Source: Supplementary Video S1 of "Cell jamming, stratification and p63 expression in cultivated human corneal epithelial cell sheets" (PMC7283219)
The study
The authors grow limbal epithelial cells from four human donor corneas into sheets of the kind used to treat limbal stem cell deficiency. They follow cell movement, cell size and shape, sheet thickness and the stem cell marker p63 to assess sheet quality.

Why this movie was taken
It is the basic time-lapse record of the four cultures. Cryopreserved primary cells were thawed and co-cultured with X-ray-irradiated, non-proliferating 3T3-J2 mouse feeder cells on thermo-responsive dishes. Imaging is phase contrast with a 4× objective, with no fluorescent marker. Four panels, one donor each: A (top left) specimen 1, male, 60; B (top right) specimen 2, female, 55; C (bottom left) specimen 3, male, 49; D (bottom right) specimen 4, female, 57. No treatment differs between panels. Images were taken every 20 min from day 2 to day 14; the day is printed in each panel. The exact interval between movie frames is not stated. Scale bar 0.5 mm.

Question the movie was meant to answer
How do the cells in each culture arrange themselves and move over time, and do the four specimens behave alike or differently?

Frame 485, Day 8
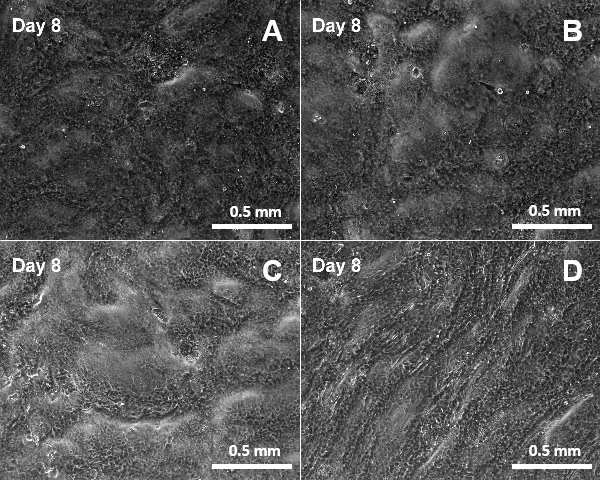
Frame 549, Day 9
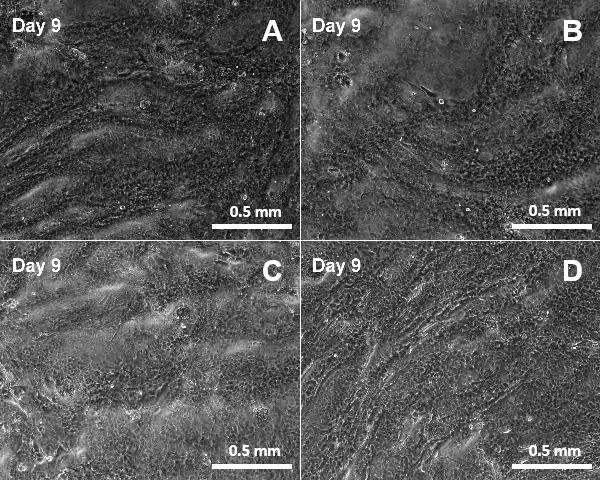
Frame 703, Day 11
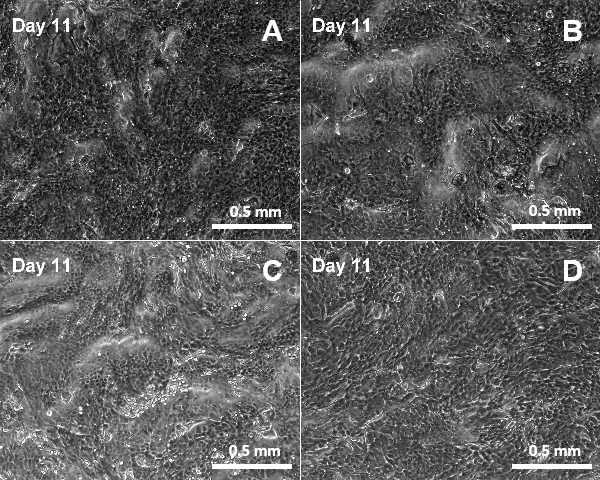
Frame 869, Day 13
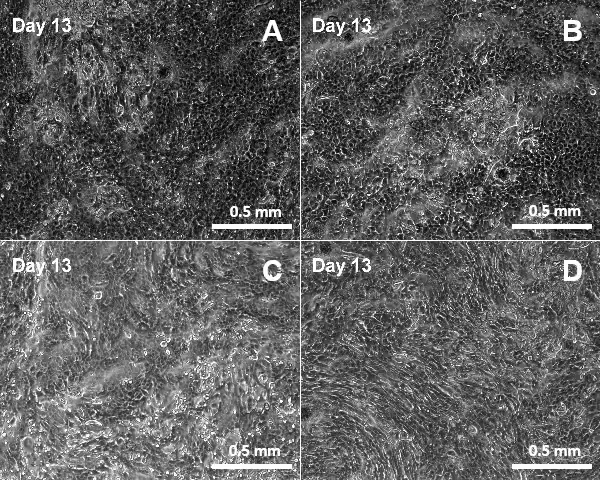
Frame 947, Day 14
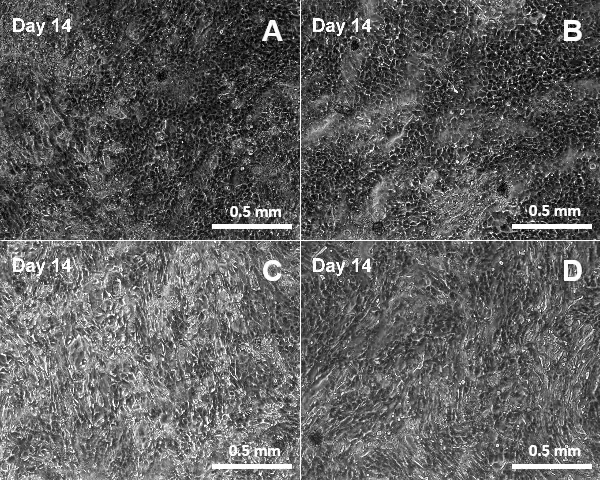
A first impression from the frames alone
Two similar dark bodies in one sheet behave oppositely: one stays put for about four days while the other is carried past it. Seen: one dark body, under 0.1 mm wide, is recognisable in nearly the same place from day 10 to day 14 (by eye within roughly 0.1 mm). A second small dark-rimmed body, followed from late day 13 through day 14, travels several tenths of a millimetre with the rough patch and ridge. The pair is an internal control against stage drift. Inference: the fixed one is attached to the dish or a deep layer and the moving one sits in or on the flowing layer, so the sheet may slide as layers at different speeds. The fixed body could be a feeder knot, a stuck epithelial plug or a hole in the sheet.

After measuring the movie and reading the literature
A stuck spot in a flowing cell sheet
In one sheet of lab-grown human corneal cells, one dark spot about 40 µm wide stays within about 0.1 mm for more than four days while the cells around it travel some 2 mm, so it is probably caught on the dish or a deep layer, but what it is made of was not tested.

What this movie cannot test comes first: whether the body is attached, how deep it lies and whether it is mouse or human. The one available test of sliding layers was negative. What follows rests on one fixed and one moving body in specimen 2.

After its jammed phase this sheet flows, as the source paper reports. One dark body does not join in. From frame 621 to 947, about four and a half days, it stays within 76 x 103 µm. Cells 109 µm away cover about 2.2 mm, reversing direction several times. A kymograph shows a dark post with the sheet streaming past. It is faint around frames 750-803, so identity is strong but not absolute.

The second body travels 552 µm between frames 877 and 933 while the fixed one moves 78 µm. In five of six intervals it matches the cells beside it within two pixels on each axis, so it rides in the sheet. Their different motion in one panel rules out stage drift.

The fixed body is not dirt: it is absent until about frame 583, arrives from below and stops. It sways with about 12% of each sheet movement (r 0.74-0.80), which suggests a yielding tether (inference).

A feeder remnant is the leading idea for its origin, at even odds. In panel A a feeder knot shrinks to a dark pit on days 5-7 and a dark body is there again to day 14, though indistinct between and shifted 147 µm from day 9. In B the body appears beside feeder-like debris. Against this, only two objects were compared, some other dark spots lie far from feeder areas, and panel D, which had a feeder strip, shows none.

For sliding layers, I looked for a second motion in the image texture. Correlation at zero displacement is 0.004 +/- 0.004, while an artificial static layer at 15% strength gives 0.029. The peak leans slightly to slower speeds, and the test left out the body's surroundings. A faint basal layer remains possible; one obstacle does not demonstrate sliding.

The paper plots one speed per specimen and does not discuss fixed bodies. The nearest paper opened shows mouse keratinocytes bypassing immobile hair follicles. What is left as new is one measured case in a cultured corneal sheet: a new case of a known kind. A mouse-specific stain, a confocal stack and imaging during cooling release would decide the rest.

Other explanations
1. Layers sliding at different speeds (the reader's inference), 15%. For: specimen 2 is about 24-28 µm thick on days 9-15 with nuclei at several depths. Against: texture has a single velocity peak, with no excess at zero: 0.004 +/- 0.004 on day 14 and -0.001 +/- 0.004 on day 11, against 0.453 and 0.331 at sheet speed. On day 14 a synthetic static layer of 15% amplitude gives 0.029. Limits: the test left out the 40 px around the body; the control was a static layer, not a slow one; the peak is slightly heavier on the slow side (0.053 against 0.030 on day 14; 0.071 against 0.044 on day 11), which path curvature could cause but which was not resolved. An optically faint basal layer is not excluded.
2. Dirt on dish or optics, under 3%. Against: absent before about frame 583, arrives by moving, changes shape, sways with flow.
3. Hole or pit in the sheet pinned to the dish, 10-15%, overlapping the best explanation. For: dark core with a bright, changing rim. A plain stagnation point is unlikely: flow is at full speed 109 µm away and reverses while the body stays.
4. Different bodies arriving in turn, 7%. For: weak contrast at about 750-803. Against: near-continuous kymograph band.
5. Stage drift: excluded by the two bodies moving differently in one panel.

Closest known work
Nearest opened: PMC7723264 (passages). Mouse basal keratinocytes bypass immobile hair follicles while suprabasal cells stay. Same: epithelium moving past a fixed obstacle. Differs: wound in living skin, follicle obstacle. What is left as new: one body in a cultured human corneal sheet held for over four days, with its motion measured against the sheet.
PMC7283219 (source, opened): same sheet and flow; does not mention fixed bodies.
PMC6904747 (opened passages): optical flow of keratinocyte colonies on 3T3-J2 feeders; nothing on anchored remnants in the passages read.
PMC3377680 (opened passages): human corneal epithelium on 3T3 or human feeders, confluent at 12-14 days; no time-lapse of remnants in the passages read.
PMC13571252 (abstract only, not opened): undulating motion in cultured oral mucosal sheets; untested.

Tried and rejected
- First seed for the moving body was wrong ('second'); replaced by template tracking from (376,222), checked by eye.
- A dynamic-programming track of the fixed body was captured by the scale-bar text until about frame 690 and discarded, so its size and scatter figures are not used; the a check track agrees with the kymograph. The same tracker's long tracks for B upper left and A are not relied on. In its control, 1 of 12 random starts reached a contrast as strong as the body; it was probably drawn to a real dark body, but this was not checked.
- Automatic detection of fixed dark bodies gave scattered weak hits, up to 354 µm from the feeder mask, and none in D; the lower-right B body itself passed in 4 of the 6 windows (not days 9 and 10). No statistical claim of feeder association is made.
- Small fixed features seen by eye in D day-means did not pass the dark-body threshold.
- The layer-sliding test found no second motion.

